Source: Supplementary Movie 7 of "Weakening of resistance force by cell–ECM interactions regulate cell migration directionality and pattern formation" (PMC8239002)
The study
The authors seed epithelial cells in defined shapes on a dish, through holes in a thin PDMS membrane that is then removed, and test how the surrounding matrix affects collective migration. Most experiments use human bronchial epithelial cells; this movie uses a second epithelial line, MDCK (Madin-Darby canine kidney).

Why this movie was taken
To compare MDCK cells left uncovered with MDCK cells covered by a layer of Matrigel (a basement-membrane gel). The supplement lists the conditions as "without and with Matrigel cover". The changed positions of the clock and scale bar suggest two clips played one after the other, probably in that order, but no label in the two frames seen confirms this. The image looks like phase contrast, with no fluorescent marker. The first and last frames show a patch seeded as a triangle. Live imaging in the paper was every 5 min. The printed clock reads 0:00 in the first frame and 72:00 in the last (probably h:min) and may restart between clips. The scale bar length is not stated for this movie.

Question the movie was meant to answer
How do the outline and area of a patterned MDCK cell group behave over time without and with a Matrigel cover?

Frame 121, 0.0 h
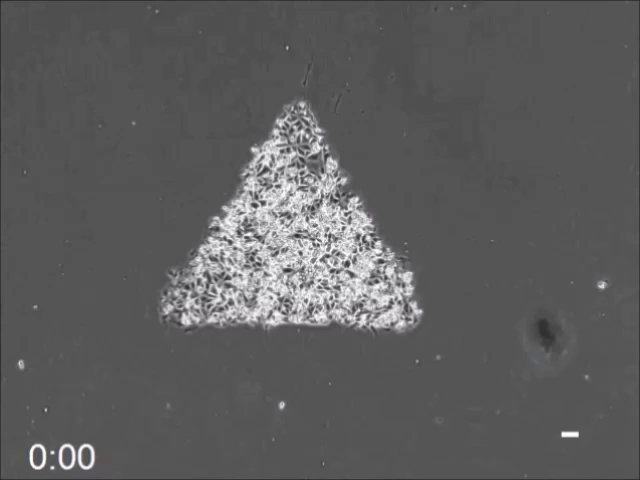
A crowded sheet of MDCK cells has just been given free edges and has barely begun to use them. MDCK is a kidney tubule epithelial line. From other work, E-cadherin junctions tie its cells together and link their actomyosin networks, while integrins grip the substrate. When a barrier is lifted, edge cells normally extend Rac-driven lamellipodia and pull followers outward, while division adds cells and contractile actin along the margin resists spreading. The sheet's outline and area therefore report the balance of traction, proliferation and cell-cell tension. Matrigel, rich in laminin and collagen IV, would offer integrin ligands and a soft mechanical load from above, and the experiment asks whether that shifts the balance. The opening title names this first case "Without Matrigel cover", so this is the uncovered reference.

The group still holds the triangle set by the stencil, with fairly sharp corners and almost bare dish around it. Many cells are rounded and refractile, so they are probably incompletely spread or stacked on others. Toward the apex, flatter, angular cells are more visible and a small gap remains, so the monolayer is not fully sealed. Only a few short, thin projections leave the base, and no broad lamellipodial front or leader-cell finger is evident yet.

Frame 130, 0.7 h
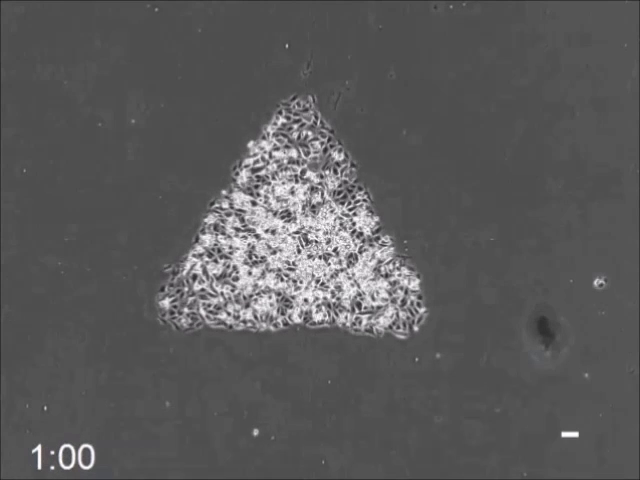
The MDCK sheet has begun to spread, mainly because its crowded cells are flattening onto the dish. By 1:00 on the clock it covers about 15% more area: the sloping sides and basal corners have moved outward by roughly a cell width, while the middle of the base lags and leaves that edge slightly concave. Other MDCK sheets show a pulse of divisions just after stencil removal (PMC7498264), but division alone is unlikely to add this much area within an hour. Along the sides and near the apex, refractile clumps give way to flatter, angular cells with distinct borders, while the centre stays bright and packed. Cells at the free edge have room to spread, probably through integrin adhesion and Rac-driven actin protrusion; interior cells remain confined.

The apex has blunted and the ragged sides have smoothed as neighbours advance together, with no leader fingers visible. The gap near the apex is smaller and rounder but still open, so neighbouring cells are probably closing in on it.

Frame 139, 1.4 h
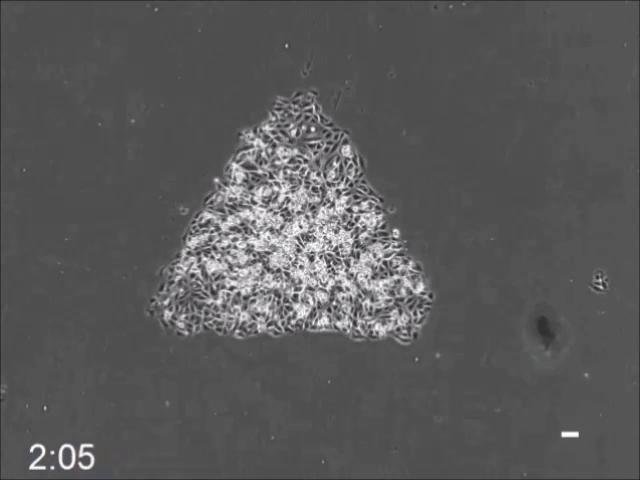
The MDCK sheet keeps relaxing its crowding outward, and its refractile, packed zone is shrinking toward the middle and base. By 2:05 the basal corners and flanks have advanced by another fraction of a cell width to about one, while mid-base still lags. Larger, flatter cells now fill the apex, where the gap has almost closed. Its neighbours probably crawled and spread into it; a contractile actin cable could contribute but cannot be seen.

The flanks, smoother earlier, are becoming scalloped as small groups bulge out, suggesting that edge traction varies locally, though no leader-led finger has formed. A small isolated cell cluster away from the sheet also changes from rounded to darker and lobed, so spreading need not depend on the sheet and probably reflects ongoing attachment.

A loose rounded body appears beside one flank, and another leaves its spot below the base, as expected where only liquid medium lies above the cells.

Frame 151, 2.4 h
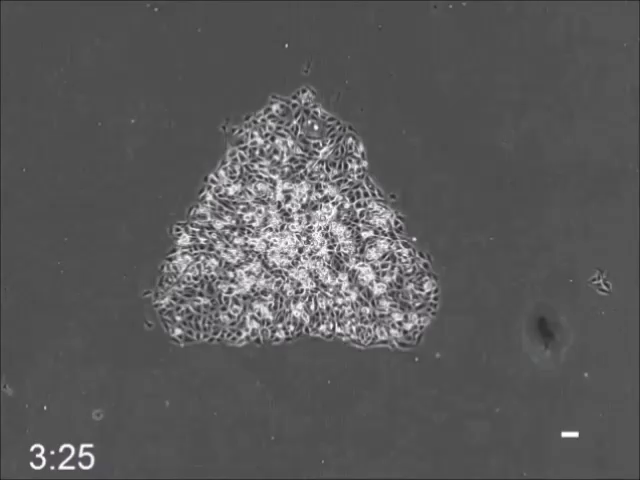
The MDCK sheet is now advancing along most of its margin and rounding off the stencil's triangle. By 3:25 the flanks and much of the base have moved out by about a cell width, and the lower corners have become blunt lobes. The lagging mid-base narrows to a notch and its last straight stretch breaks up, as cells there probably gain enough grip to protrude. Cells behind both lower corners now form a distinct cobblestone, while the centre stays refractile. Spreading therefore still seems to work inward from the free edge, relieving crowding; line tension along the margin could also help round the corners.

One or two cells sit just outside one lower corner, perhaps detached edge cells or settled debris, but no leader-led finger follows them. The original gap below the apex has sealed, while a second smooth patch has widened nearer the tip around two bright particles; it is either a new gap or a very thin, stretched cell.

The loose body drifts steadily away over many cell widths through the fluid overhead.

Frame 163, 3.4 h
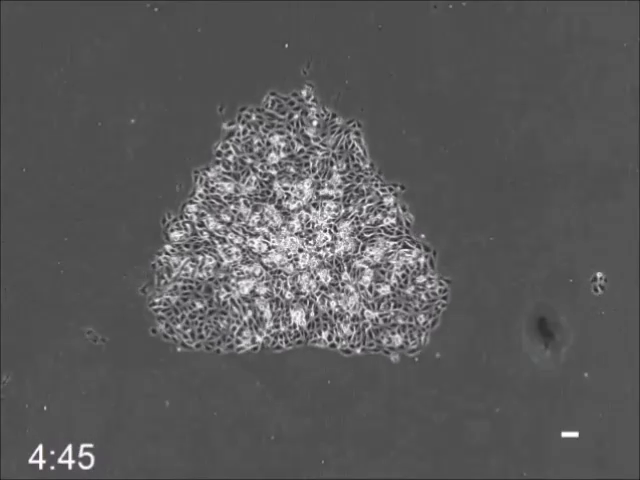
The MDCK sheet is now drawing its packed interior into the spreading process. By 4:45 the once nearly continuous refractile core has broken into islands separated by darker, flatter cells. Some interior cells are elongated, pointing toward the flanks or base. That probably reflects tension transmitted through E-cadherin junctions from crawling edge cells, although interior cells may also be crawling or sinking from a stacked layer into the monolayer.

The basal corners move outward by another half to one cell width, and mid-base advances further than its neighbours, so its notch is now shallow. The flanks remain scalloped without a sustained leader finger. At one lower corner, the sheet reaches a cell that had been just outside it, making an attached cell more likely than debris there.

The second smooth patch near the apex shrinks, favouring a closing gap. The isolated cluster abruptly compacts, with one member bright and rounded; contraction, partial detachment or mitotic rounding could explain this. Loose clumps still drift freely above the dish.

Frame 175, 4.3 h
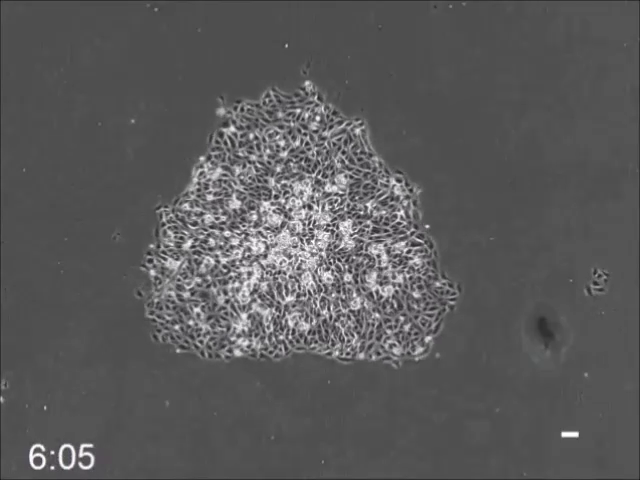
The MDCK sheet keeps trading crowding for area, now with clearer directional strain in its interior. By 6:05 the refractile islands have thinned into smaller clumps, leaving one main packed zone near the centre. Between this zone and the base, many cells lie elongated toward the free edge, and similar stretching appears toward one flank. This fits tension passed back through cell junctions, although followers could also be crawling actively.

Advance is uneven: the flanks and parts of the base gain up to about a cell width, while the apex tip barely moves, so the outline broadens into a blunter shape. Near one basal corner several cells push out as a short lobe, possibly an early finger, but no distinct leader cell is evident. Along the opposite upper flank, the sheet reaches a cell that had been just outside it.

The isolated cluster quickly respreads, so its rounding was transient; contraction or division remains possible. A body lying beside the flank drifts freely away, again consistent with no gel.

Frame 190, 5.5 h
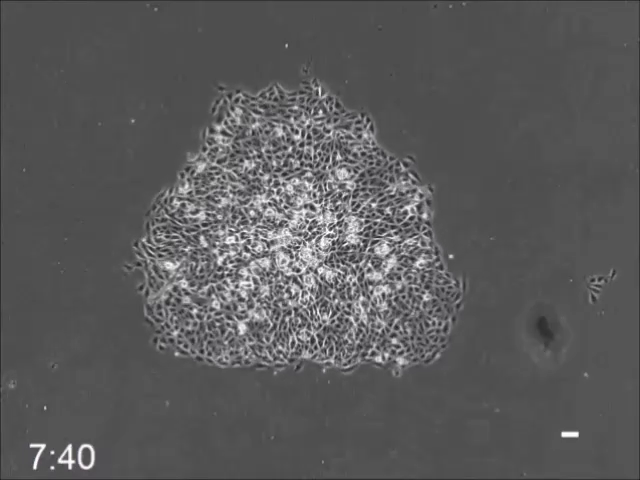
The MDCK sheet is now spreading outward on nearly all sides, with lagging stretches of margin catching up. By 7:40 it covers about twice its starting area; the base has gained roughly a cell width and its mid-base notch is almost gone. The shoulder beside the apex has risen nearly level with the tip, leaving a broad, flattened top. The lobe near one basal corner, which I called a possible early finger, is absorbed as its neighbours advance, so it was a brief local lead. Junctional coupling and crawling into free space on both sides could each produce this catch-up.

Inside, the refractile clumps thin further, and elongated cells now fan from the packed centre toward the base and both flanks. That radial pattern fits a sheet stretched by its whole margin, though active follower crawling remains possible.

The isolated cluster opens out, one cell stretching away from the others, so cells outside the sheet are motile too.

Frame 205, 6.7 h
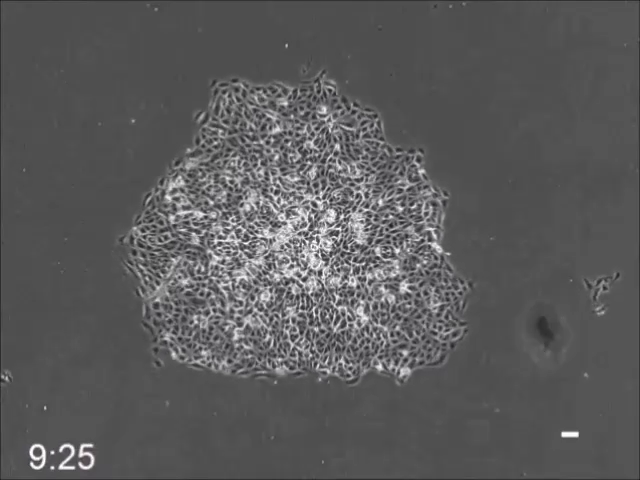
The MDCK sheet keeps expanding, but traction now seems to differ enough around its margin to make the outline lobed. By 9:25, one lateral flank has pushed out one to two cell widths into a blunt point, with slender cells behind it aligned along its direction of advance. Their alignment suggests tension carried through junctions, although followers may also be crawling. The opposite flank advances too, but notches remain between its bulges, so catch-up there is incomplete.

The base gains about a cell width. Some of its edge cells lie flattened along the margin, consistent with edge tension, though no actin cable can be seen. The refractile clumps fade further and more interior becomes cobblestone, so unpacking still probably supplies much of the new area.

The isolated cluster loosens into a branched chain and a bright, rounded body appears at its lower end; this could be a retracting, weakly attached or mitotic cell. I see no completed division.

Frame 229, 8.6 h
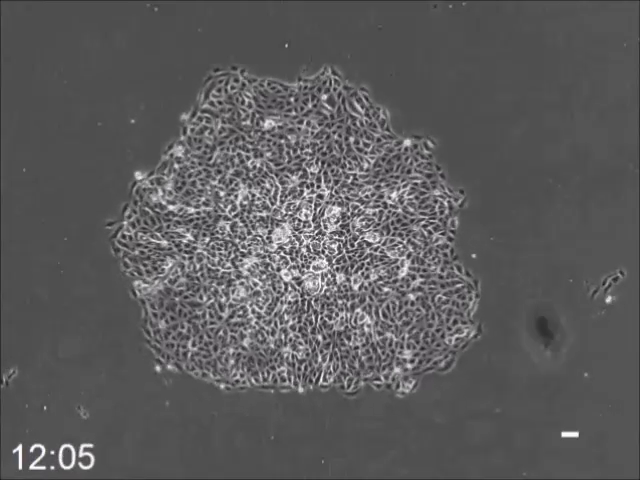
The MDCK sheet is still converting crowding into area, with its surplus cells now largely reduced to a small core. By 12:05 most of the interior is cobblestone, and the remaining refractile material sits near the centre as a few compact, rounded clusters among small, tightly packed cells. These are probably stacked or poorly attached cells left on the monolayer. Slender cells radiate from this core toward both base and apex, as expected if the surrounding margin stretches it, though active crawling could contribute.

The margin gains one to two cell widths, most along the base and one upper flank. One flank notch becomes shallower, while the top forms a concave arc between two advancing shoulders, consistent with edge tension or simply slower local protrusion.

In the isolated cluster, the lowest cell first elongates again and moves back to its neighbours, then from about 11:40 contracts into a compact, very bright ball. Such complete rounding over some 20 minutes fits entry into mitosis, although no split has happened yet. A rounded loose body that had been drifting slows, settles and becomes irregular and elongated, suggesting a live loose cell or pair of cells attaching.

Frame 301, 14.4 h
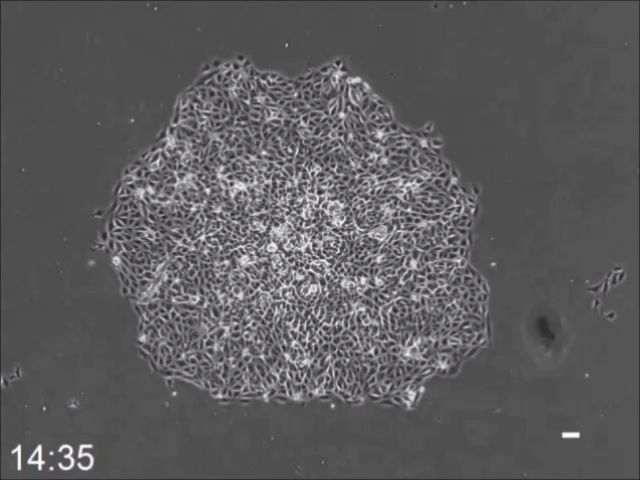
The MDCK sheet keeps spreading up to 14:35, then the recording holds on one image. The clock stops and every cell is unchanged, so this is a frozen clip, not an arrest of migration.

During the live stretch, about 2.5 h, the base and flanks gain one to one and a half cell widths. The sheet now covers about 2.9 times its starting area, and it has added area at a nearly constant rate of about 13% of the starting area per hour. The top stays indented between two advancing shoulders, and one basal corner draws out into a small point, probably from locally stronger protrusion. The outline is now a lobed, rounded polygon with little of the triangle left. In the core, several refractile clusters shrink or dim into the cobblestone, suggesting that piled cells are flattening, joining the monolayer or being shed. Small, tightly packed cells remain there, so the crowding is not fully relieved.

Beyond the sheet, the compact bright ball in the isolated cluster is replaced between about 12:15 and 12:45 by two separate bodies that move apart and spread. This is most likely a completed division, so proliferation is under way outside the sheet at least. The loose settled cell turns round again and stays nearly in place, so its attachment is uncertain.

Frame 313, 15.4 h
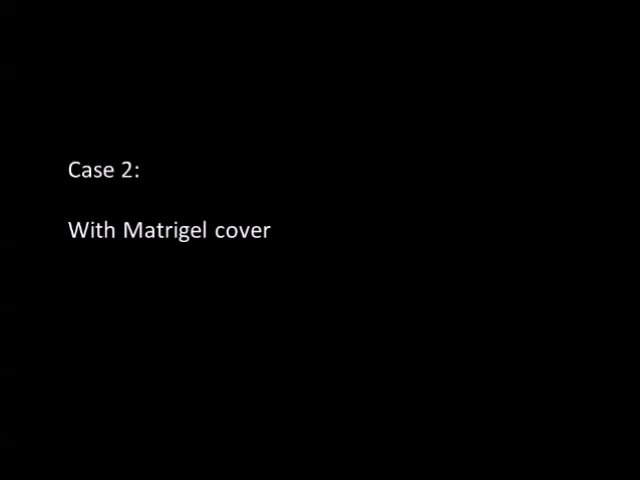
The uncovered MDCK sheet's record has ended, and no cells are visible now: a title card introduces the second case, "With Matrigel cover". The first sheet therefore serves as the baseline: by 14:35 it had spread on all sides, lost its triangular outline, nearly tripled its area and unpacked most of its crowded core, without a sustained leader-led finger.

The covered group should be compared with it at matched clock times, because the second clip probably runs to 72:00, long enough for several rounds of division to add cells. Matrigel could speed or redirect migration by giving cells laminin and collagen IV to grip from above, or slow it by confining them. Which of these dominates in MDCK cells is still open, since nothing of the covered group's behaviour has been shown yet.

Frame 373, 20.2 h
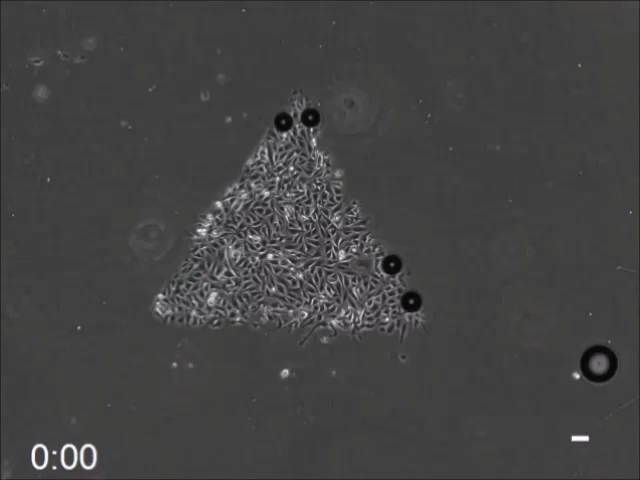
The Matrigel-covered MDCK sheet starts its own record, with the clock back at 0:00 and its outline still close to the stencilled triangle. Its cells are in a different state from the uncovered group at its start: most are already flat, angular or slender, and refractile clumps are few, mainly along one flank and at a basal corner. These cells probably had longer to attach and spread, perhaps while the gel was added and set, or were seeded less densely. Matched clock times alone, as I suggested, are therefore not a fair comparison, because this sheet has less stored crowding to release.

The slender cells point in varied local directions, so no sheet-wide flow is evident. Along the base and at one corner, a few thin cells reach outward, possibly the first protrusions under the gel. The dark-ringed spheres are probably air bubbles trapped with the gel, and they hide parts of the margin. A single time point cannot yet show what Matrigel does to migration.

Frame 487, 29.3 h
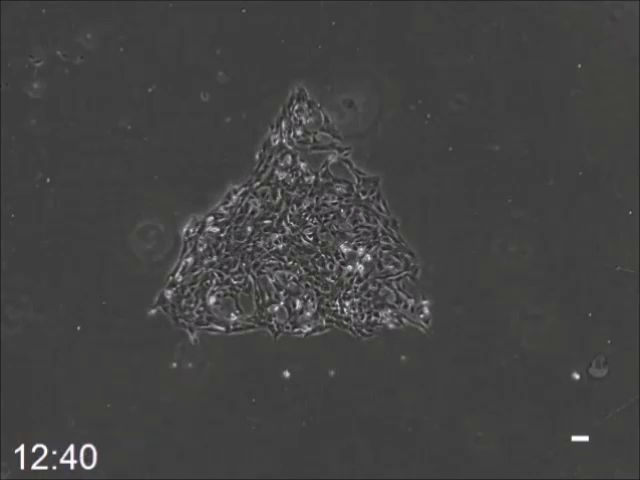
The Matrigel-covered MDCK sheet is reorganising more than it is expanding. It began on almost the same footprint as the uncovered sheet, gains about 15% in area in the first 5 h and then stalls, whereas the uncovered one had reached about 2.7 times its starting area by a similar time. By 12:40 it still reads as a triangle: one flank has advanced by a few cell widths, but the base has barely moved. Their different starting density still limits that comparison.

Movement comes in two phases. By about 4:15, slender cells project singly from the advancing flank. From about 6:15, neighbouring cells bridge the bays between them, then lie along the margin as thin strands, enclosing cell-free gaps below the apex. The base tightens into shallow arcs between pointed corners, suggesting contractile cells pulling between adhesions, although no actin cable can be seen.

Late in the interval, cells curve around rounded clearings near the base. These could be gaps opened by tension or very thin cells. In other work a collagen overlay makes MDCK sheets fold inward and form lumens, but only with soft gel below as well as above, not on a coated coverslip (PMC4149355), and no inward fold is seen here.

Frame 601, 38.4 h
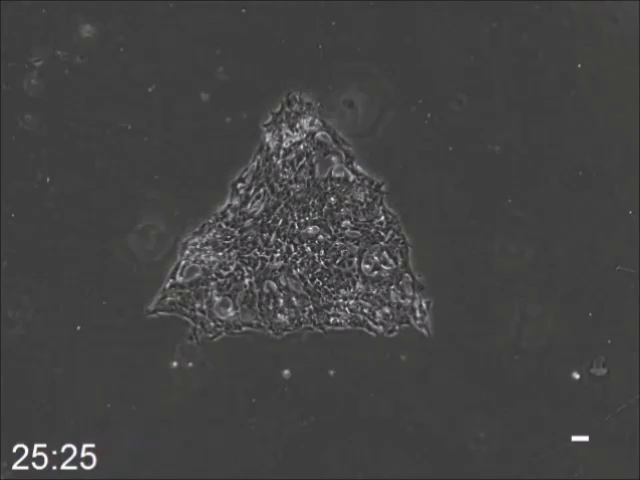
The Matrigel-covered MDCK sheet is remodelling its interior instead of gaining ground. By 25:25 its area has changed by no more than a few per cent. From about 14:40, small, rounded profiles appear in the lower middle and then occupy much of the centre, replacing slender ones. Division within a nearly fixed outline could contribute, but so could cells shortening, rounding up or sliding over one another under the gel; phase contrast does not separate these, and no individual division is resolved.

The margin mainly smooths. Cells narrow the gaps below the apex and the bulge on the opposite flank straightens, while the base remains a row of shallow arcs between points. This still fits contractile edges anchored at a few adhesions, with gel confinement perhaps adding resistance. Between 23:10 and 25:25 the apex blunts and pulls back slightly as refractile cells gather behind it, suggesting local contraction or piling.

Several rounded clearings persist with sharper rims, and one near a flank, open by about 14:40, ends up crossed by spoke-like cells. Closing holes, fluid-filled domes or early lumens all remain possible.

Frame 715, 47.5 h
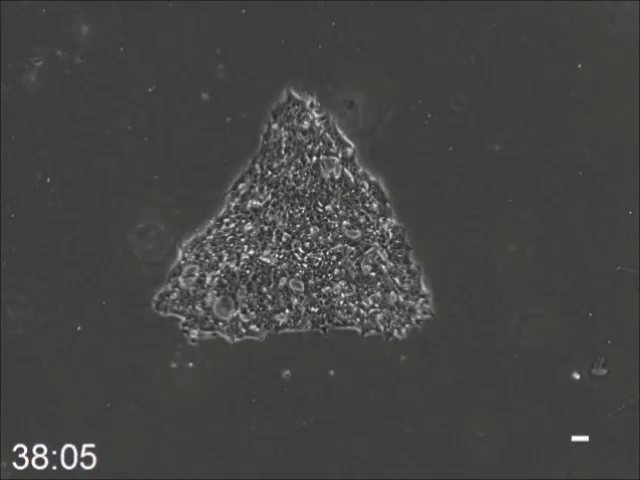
The Matrigel-covered MDCK sheet changes the shape of its cells without gaining much territory. Area rises by only about 4% to 38:05, but slender cells give way to small, rounded, bright profiles from the centre to the flanks and apex, most clearly between about 31 and 37 h, and the whole interior grows brighter. Because the outline does not shrink, whole-sheet contraction explains this poorly. Cells are probably becoming rounder and taller or stacking, with division, expected over this time, supplying some of them. The spacing of the profiles does not clearly fall, so a rise in cell number is not established and no division is resolved.

The margin still resists advance. The base draws into a straighter middle stretch between small points, while one basal corner rounds and the other loses its spike, consistent with edge tension and possibly gel confinement. One flank advances only slightly near its lower end. The apex regains its small loss and its refractile cells disperse, so that retreat was transient.

The spoke-crossed clearing holds its rim until about 33:50, then becomes irregular and smaller, suggesting closure or collapse. Others persist, which weakly favours fluid-filled domes or lumens over simple holes.

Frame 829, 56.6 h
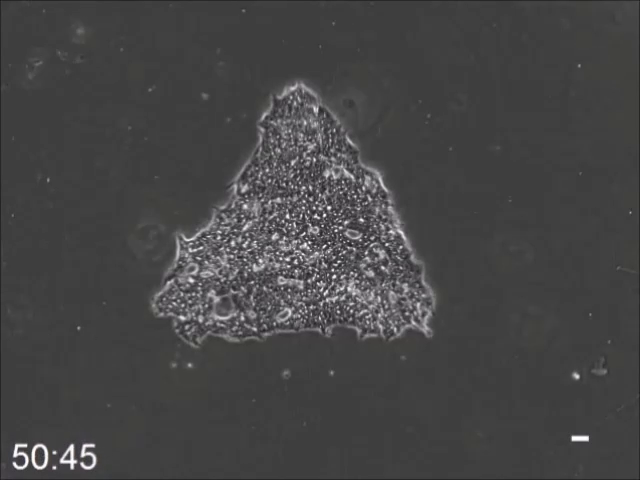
The Matrigel-covered MDCK sheet creeps outward again while its interior grows brighter and its margin is pulled into arcs. Area gains about 7% by 50:45, and the interior becomes a uniform mosaic of small, bright, rounded profiles with few slender cells left. Rounder, taller or stacked cells would look like this. In the same study's 3D imaging, probably of bronchial cells, Matrigel-covered cells lie several layers deep at 24 h while uncovered ones are a flat layer. Division probably adds cells too, but none is resolved.

The advances are local: the apex rises by about a cell width and broadens, and a shoulder bulges from one upper flank by about 44:30. From about the same time, a horn-like point stands out on the opposite flank beside a concave edge, and part of the base, straight earlier, scallops again between points. This suggests contractile edges pulling between firm adhesions, with protrusion slightly exceeding recoil; gel resistance may contribute.

The spoke-crossed clearing regains a broad rim around 42:15–44:30, then breaks up, so my earlier reading of closure was premature. Swelling and collapse of a fluid-filled dome is possible, as is transient tearing. The last gap below the apex also shrinks to a small, irregular remnant. The large basal clearing persists but becomes irregular.

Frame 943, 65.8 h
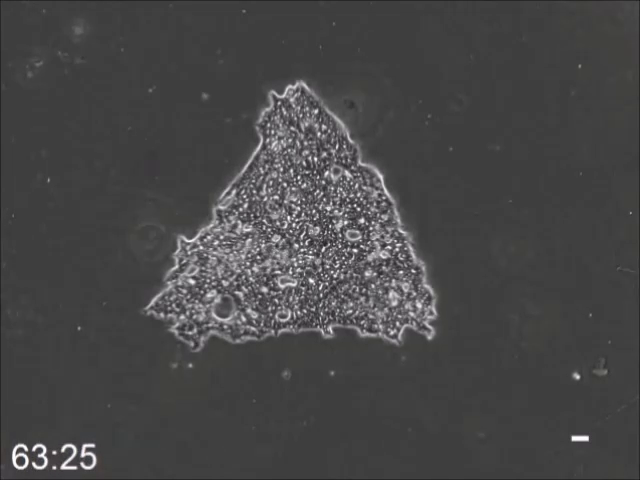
The Matrigel-covered MDCK sheet still creeps outward slowly, while its edge cells keep remodelling the margin. By 63:25 it has gained about another 4% in area, and the interior keeps brightening until about 61 h without becoming clearly finer. That suggests cells still thickening, rounding or stacking more than visibly multiplying in one layer. Contact inhibition of proliferation, or division balanced by cell loss, could hold their number steady, but neither can be resolved here.

Along the upper flank above the horn-like point, thin cells lie along the edge by 53:00–55:00, and the ragged margin there becomes a smooth, taut line. The nearby basal corner draws out into a sharp tip, the apex splits into small points, and the base keeps its arcs between spikes. This again suggests contractile edges held by a few adhesions, with protrusion confined mainly to those anchors.

The large basal clearing, which I called irregular, is round and sharply rimmed again by about 53:00 and stays so, while another rounds up near the opposite flank. Such rounding despite a crowded surround favours pressurised domes or lumens, though tension-held holes remain possible.

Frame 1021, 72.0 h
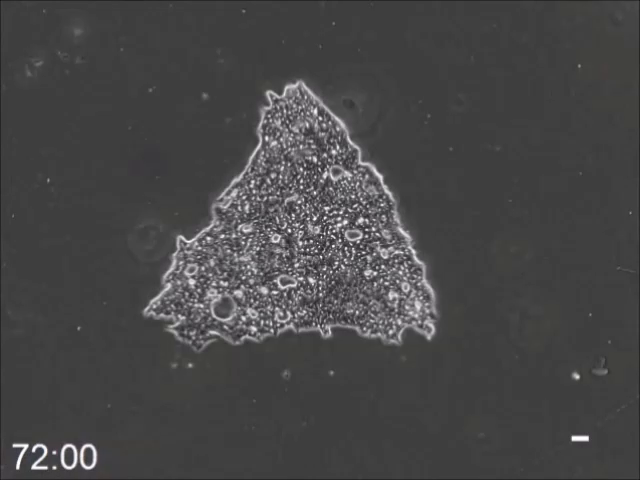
The Matrigel-covered MDCK sheet ends at a standstill in area, with its cells still remodelling inside a held outline. From about 64:00 its slow creep stops, with less than 1% gained by 72:00. The base keeps its arcs between small anchored points, and the basal corner that had drawn out blunts slightly, so edge protrusion and retraction nearly balance. The interior is neither finer nor brighter, so whatever was thickening or crowding it has also levelled off, though division and cell loss remain unresolved.

The clearings behave independently. The large basal one keeps its round rim, the rim of a smaller one beside it breaks open after about 69:00, and a few tiny ones sharpen elsewhere. Such separate fates fit individual domes or lumens filling and emptying, although closing holes remain possible.

Over 72 h this sheet stays roughly triangular and ends at about 1.4 times its starting area, whereas the uncovered one had lost that shape and reached 2.9 times by 14:35. Matrigel probably restrains MDCK spreading, through confinement or altered adhesion and tension, but one patch per condition and unequal starting density limit that conclusion.

